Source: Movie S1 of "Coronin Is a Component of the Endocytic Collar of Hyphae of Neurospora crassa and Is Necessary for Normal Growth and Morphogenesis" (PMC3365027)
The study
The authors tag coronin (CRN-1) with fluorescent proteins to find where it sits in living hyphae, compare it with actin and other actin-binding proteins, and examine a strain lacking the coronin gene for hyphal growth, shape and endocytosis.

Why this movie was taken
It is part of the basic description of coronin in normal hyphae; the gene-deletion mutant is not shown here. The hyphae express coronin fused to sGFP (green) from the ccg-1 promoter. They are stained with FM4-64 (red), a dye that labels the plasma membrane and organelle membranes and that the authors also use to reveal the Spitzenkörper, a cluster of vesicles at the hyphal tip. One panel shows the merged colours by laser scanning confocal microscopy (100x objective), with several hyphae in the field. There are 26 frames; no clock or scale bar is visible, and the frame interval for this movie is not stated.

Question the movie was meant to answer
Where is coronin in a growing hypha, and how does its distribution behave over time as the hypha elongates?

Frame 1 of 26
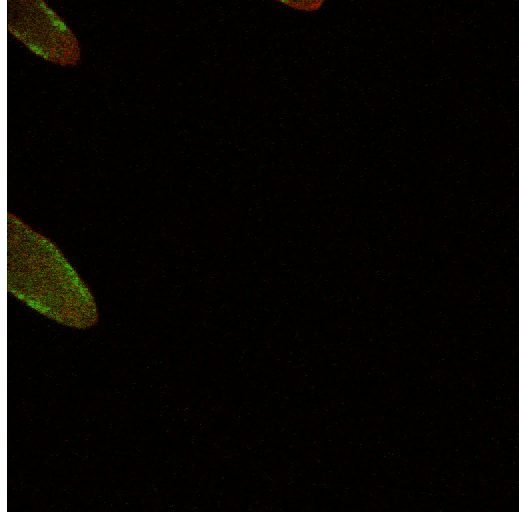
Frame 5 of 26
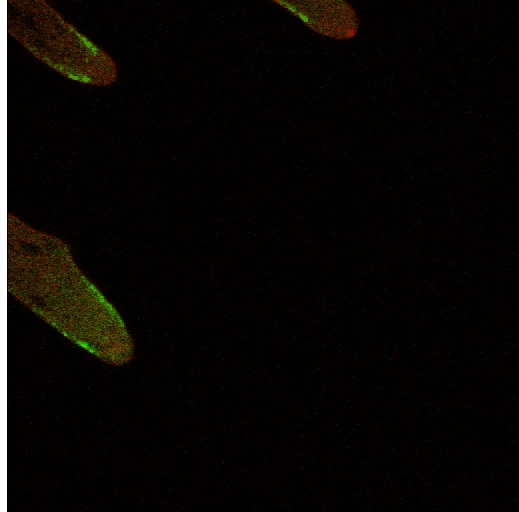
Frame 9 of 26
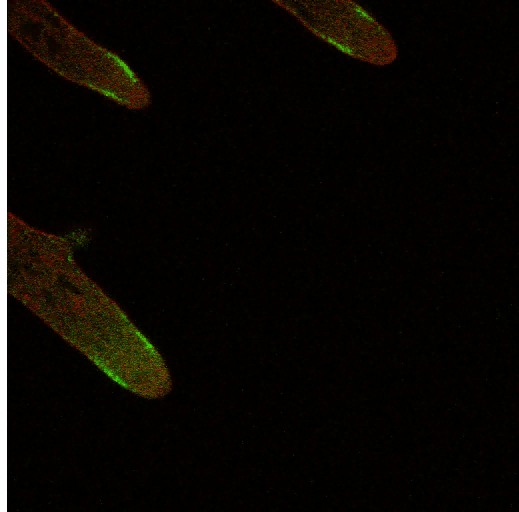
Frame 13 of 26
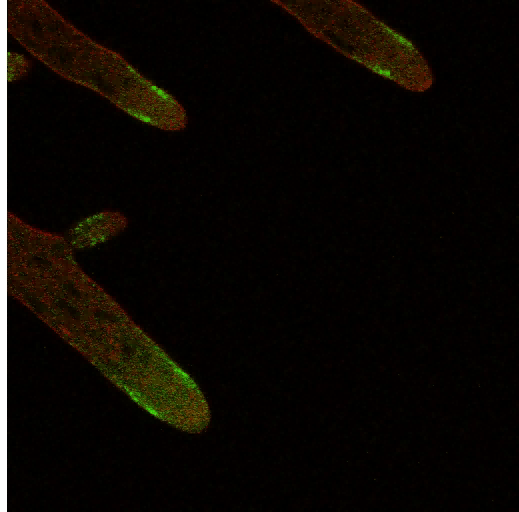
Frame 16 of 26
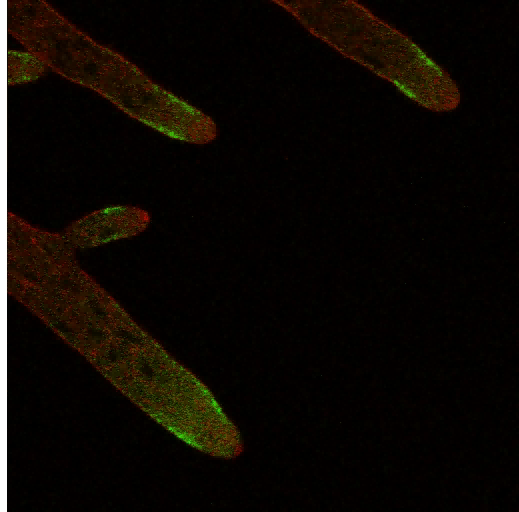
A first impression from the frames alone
Branch swelling precedes CRN-1 recruitment, and scattered CRN-1 then resolves into a collar. Frames: the flank shoulder is visible by frames 3-5 without a strong CRN-1 band. CRN-1 appears at the bulge at frames 6-7, speckles most of the bud at frames 9-11, then lines both flanks behind an FM4-64-rich apex by frames 14-16. Inference: the wall yields before the CRN-1 patch machinery assembles, and exclusion from the apex arises only once secretion becomes focused there. The bud partly rises into focus, which could mimic some of the sorting.

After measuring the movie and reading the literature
New branch swells before coronin patches return
In two of two new flank swellings in one movie of a fungus, the wall was already bulging for three or four frames while few coronin patches were visible there, and the patches then appeared; the later change from speckles to a neat collar, seen in the one that became a branch, can be largely explained by that branch coming into focus.

A hypha makes a side branch by opening a second growing tip on its flank. Does the wall bulge before coronin-bearing endocytic patches gather there, and do the patches then sort into a collar? The deciding tests, z-stacks with a clock and a second marker, cannot be run on this one-plane movie.

The first half holds for 2 of 2 new swellings in this movie, with a correction. At the branch the flank excess grows from 1.7 px in frame 1 to 8.2 in frame 5 and 15.1 in frame 7. Bright coronin pixels on its cortex are 0-7% in frames 3-5 and 30-36% in frames 6-7, while the opposite flank stays at 0-3%. Among 12 flank windows only this one shows a gap followed by a return, at four threshold settings. But in frames 1-2 the tail of the parent's collar still lines the site (28-33%), when a slight bulge already exists. So coronin was not absent before the swelling began; the sequence is collar passes, patch-poor swelling, coronin returns. A second, stalled bump repeats it faintly: a rise of 0.81 in cortical ratio against at most 0.41 in separate windows. Against generality, three flank humps in the other coronin movie showed no lasting return and no branch in the frames viewed.

The second half, one bud, is mostly explained by focus. The bud leaves the focal plane and comes back; rim-to-core ratio rises from 0.54 to 0.89 for the membrane dye and from 0.40 to 0.89 for coronin in frames 10-16. A grazing slice of a collar looks speckled, as the paper's 3D view does. Coronin starts lower, so some true sorting is not excluded. Nor is apical exclusion late: relative to the dye the tip is already coronin-poor in frames 9-11 (0.56, 0.46, 0.39 against 1.19, 1.44, 1.12). Why is untested; a dye cap on an early bulge in another wild-type movie only suggests that membrane traffic is focused early.

The source text and Figures 1, 2, 3 and 11 do not describe coronin at branch birth. The nearest work, a 2025 fimbrin study, reports accumulation at the protuberance, a cap and then a collar in branches; fimbrin and coronin colocalise. CDC-42 and RAC precede emergence. What is left as new is the patch-poor window and the missing coronin cap, on two events and one bud. A modest new case of a known kind.

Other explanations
1. Focus hides earlier patches above or below the plane. For: the bud is dim in both colours and poorly joined to the parent in frames 7-10. Against for frames 3-5: the edge is sharp and site red is 0.80-0.89 of inner red, as in frames 1-2. 0.35 that it accounts for the delay.
2. Residual collar primes the site, and the gap is turnover. For: frames 1-2 are positive while a slight excess exists. Against: the opposite flank carries a similar passing band and does not branch (0.50, 0.15). Not excluded; 0.3.
3. The shoulder is a relic of tip wobble. For: S2 humps do not become branches. Against in S1: excess grows frame by frame in event 1 and becomes a branch. 0.1 for event 1; 0.3 for event 2, which stalls at about 5 px.
4. Apical exclusion begins only once FM4-64 focuses (the reader's inference). Against: tip green/red is already about half the body or less in frames 9-11, with separated intervals, before the bright red apex of 14-16. FM4-64 itself could enrich at the tip, so this is exclusion relative to membrane dye. 0.2.
5. Chance patch or noise. Event 1: 1 of 12 windows, stable over thresholds; 0.05. Event 2: top of its windows but faint; 0.25.
6. Bleaching or display gain: global, cannot raise one site while the opposite flank stays low; below 0.05.
Rivals 1-3 can act together, so the figures are not meant to sum to one.

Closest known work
Nearest: PMC12387980 (opened; J Fungi 2025): fimbrin-GFP in N. crassa branches (n=17). Patches gather at the emerging protuberance, form an apical cap, then a subapical collar as elongation quickens; the collar goes with a visible Spitzenkörper. Displacement by exocytosis is offered as an untested hypothesis. Same: organism, lateral branch, endocytic patches, progression to a collar. Different: fimbrin, not coronin (it names coronin as future work); the passages read do not time patches against first deformation. Left as new here: the patch-poor swelling before return (2 of 2), and no clear coronin cap (1 bud).
PMC3210136 (opened): CDC-42 at future branch sites at least 1 min, RAC up to 20 s, before emergence. Different proteins; makes a later coronin arrival unsurprising.
PMC3365027 (source, opened): coronin colocalises with fimbrin in mature collars, so the fimbrin result should carry over; no branch timing.
PMC3265482 (search result only): polarisome proteins, not opened.

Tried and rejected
A first ray-based cortex measure followed the wrong edge once the bud overhung; replaced by a distance-transform band. Its mean-based ratio gives weaker contrast than the bright-pixel fraction, and is reported. S4 (file s005, Lifeact in the mutant): the bulge is already broad at frame 1 with actin on its apex in most early frames and a clearer apex at frame 16, so onset cannot be dated; if anything it shows actin on a bulge apex, unlike the coronin-poor window. S3 has a branch already formed. The WT FM4-64 movie (file s007) shows dye cap from the first stage of a bulge but no coronin. S2 humps gave no return. A left-edge hypha in S1 fills its tip with CRN-1 near a neighbour; not pursued.

